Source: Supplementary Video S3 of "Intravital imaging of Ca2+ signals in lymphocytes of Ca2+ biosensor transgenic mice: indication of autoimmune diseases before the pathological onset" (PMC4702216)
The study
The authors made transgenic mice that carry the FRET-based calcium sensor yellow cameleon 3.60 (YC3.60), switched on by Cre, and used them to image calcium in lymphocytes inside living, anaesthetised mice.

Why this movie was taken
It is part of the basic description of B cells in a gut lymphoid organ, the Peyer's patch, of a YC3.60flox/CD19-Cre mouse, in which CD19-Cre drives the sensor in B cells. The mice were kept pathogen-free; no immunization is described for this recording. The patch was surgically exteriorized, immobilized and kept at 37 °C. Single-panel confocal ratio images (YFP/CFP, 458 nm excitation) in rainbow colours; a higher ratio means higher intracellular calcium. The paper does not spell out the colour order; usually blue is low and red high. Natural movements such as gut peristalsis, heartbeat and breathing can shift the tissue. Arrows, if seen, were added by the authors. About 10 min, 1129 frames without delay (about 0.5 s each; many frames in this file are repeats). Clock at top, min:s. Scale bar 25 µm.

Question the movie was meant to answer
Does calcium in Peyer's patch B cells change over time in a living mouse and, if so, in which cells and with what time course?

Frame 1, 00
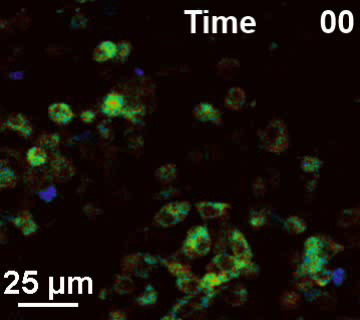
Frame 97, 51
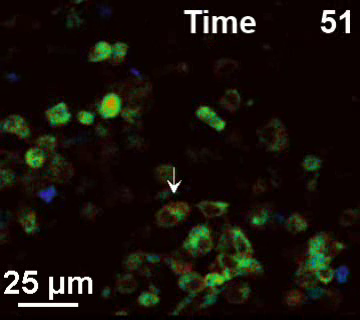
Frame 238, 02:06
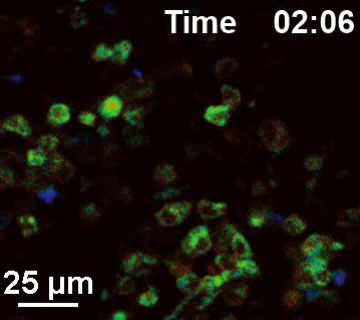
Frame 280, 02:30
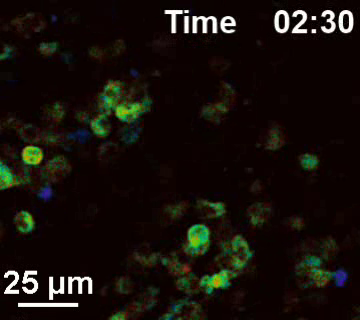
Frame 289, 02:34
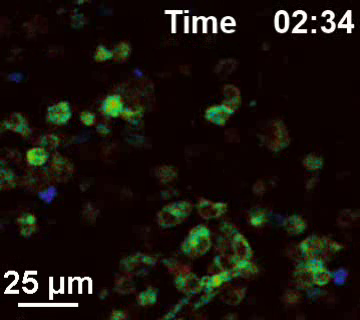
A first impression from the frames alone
A B cell stays raised for ten minutes, with sensor and highest ratio across the interior and no dark nucleus. Seen: this cell lacks the dark centre of most neighbours, keeps a high-ratio interior whenever it is in plane, and changes shape. Established: this cytosolic sensor is normally excluded from the nucleus. Inference: the missing dark nucleus may be a clue in itself. It could reflect nuclear-envelope breakdown in a mitotic cell (Peyer's patches usually contain germinal centres), a displaced nucleus as in a plasmablast, a leaky stressed cell, or a plane that misses the nucleus. Sustained receptor-driven Orai entry remains possible. Later angular shapes weaken simple mitotic rounding.

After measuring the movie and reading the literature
One gut B cell keeps a high-ratio centre
One very bright B cell in a mouse gut lymphoid organ kept the highest calcium-sensor ratio in its centre for about ten minutes while several neighbours only flashed briefly, but without the raw colour channels it is not possible to say whether this is steady high calcium or an error tied to its brightness.

The untestable points come first. Whether this cell's calcium is really high needs the raw CFP and YFP channels; whether its nucleus is absent needs a z-stack with a DNA dye; its identity needs a marker. None is in the files.

What is seen is one cell in one movie. Its centre had the highest ratio in 21 of 22 samples and the second highest in the other, against 5-11 other cells each time. It never spiked, while four other regions did so briefly, and it came back after two short focus shifts. The first reader overstated two things. The cell is not high across its interior: the raised ratio is a central spot that fades to ordinary values at the rim. And the lack of a dark nucleus is not special: at frame 401, 8 of 10 other segmented cells were as filled, with ordinary green centres. The missing nucleus therefore says little, and nothing else points to mitosis.

I first took the orange centre for detector overload. Two arguments for that did not survive. Real transients also leave the outer rim almost unchanged: 9 of 9 events, 6 hue units or less, while the core moved 40-88. So a normal-looking rim does not exclude calcium. And in the authors' ionomycin movie bright filled cells are not locked in colour: 8 of 9 turned mostly red, much like 77 of 85 dim cells. In addition, 19 of 19 samples of other bright-centred cells had ordinary hue.

Overload is not excluded. The cell's displayed brightness is on a plateau, so it may be brighter than every cell it was compared with; its mid-bright pixels are only slightly shifted; and its ratio falls when the plane leaves it. Against overload, core colour does not follow edge brightness.

A bright plasmablast is a plausible identity, since CD138+ cells carry more sensor and make up 1.4% of sensor-positive patch cells. This is inference. Steady high B cells are already known: in the source paper's immunized and lpr spleens (Fig. 5e), in at least one cell of S7, and as calcium-high plasmablasts in lymph node by lifetime imaging (PMC8060033). Figure 3a shows this cell unmarked. What would be new is only its place, an unimmunized Peyer's patch. I give real raised calcium about 45%, brightness error about 35%, a compartment effect about 15%.

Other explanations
1. Brightness error, including clipping of the CFP channel first (about 35%). For: brightness plateau, central spot, baseline ratio near 0.6 so CFP may be the larger signal (inference). Against: 19 of 19 other bright cores are normal; core hue does not follow edge brightness (rho 0.03) and the late cell is brighter at its edge yet less orange; core is not noise-free (high-pass 9 against 12). The S1 comparison came out against it: after ionomycin 8 of 9 bright filled objects went mostly red at frame 35, like 77 of 85 dim cells at frame 37, so bright cells there are not generally locked.
2. Compartment effect: sensor in the nucleus or centre reading differently through calcium, pH or cleavage (about 15%). For: central spot, filled look. Against: filled cells with ordinary centres are common. No DNA dye.
3. Mitosis, dying or leaky cell together (about 5%). Against: no plate, cleavage or blebbing seen, sensor retained.
4. Plane missing the nucleus may explain the filled look, not the colour. A ring appears about 4 um away during plane shifts; whether it is this cell is undecided.
5. Drift or repeated frames do not explain persistence (shift 3 px or less; no repeats among kept frames).

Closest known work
PMC8060033 (eLife 2021, opened in passages) is the nearest outside paper: CD19-Cre TN-XXL mice, lifetime imaging in lymph node after immunization, calcium-high plasmablasts in medullary cords, and a B cell with stable raised signal during dendritic-cell contact. Same: lasting high level in some B-lineage cells in vivo. Differs: tissue, immunization, and a readout not dependent on a channel ratio. PMC4702216 (source, opened in passages): lasting high cells in immunized and lpr spleen; this cell shown but not described. What is left as new: one candidate steady cell in an unimmunized Peyer's patch. PMC5159486 and PMC6203801 were not opened (same sensor in gut epithelium and glands).

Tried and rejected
My first reading, detector overload, rested on two arguments that failed on checking. (a) Matched-brightness pixels suggested true transients redden rims while this cell does not; measured by distance from the edge, rims hardly move in 9 of 9 transient events. The rim band includes dim halo pixels, so it is a weak measure either way. (b) S1 flat pixels seemed locked in colour, but that sampling selected pixels, and even there one frame (34) had median hue 5; by cell, 8 of 9 bright objects turned red. Low pixel noise and frame-by-frame brightness links gave no clear support. The natural focus shift did not settle the nucleus.

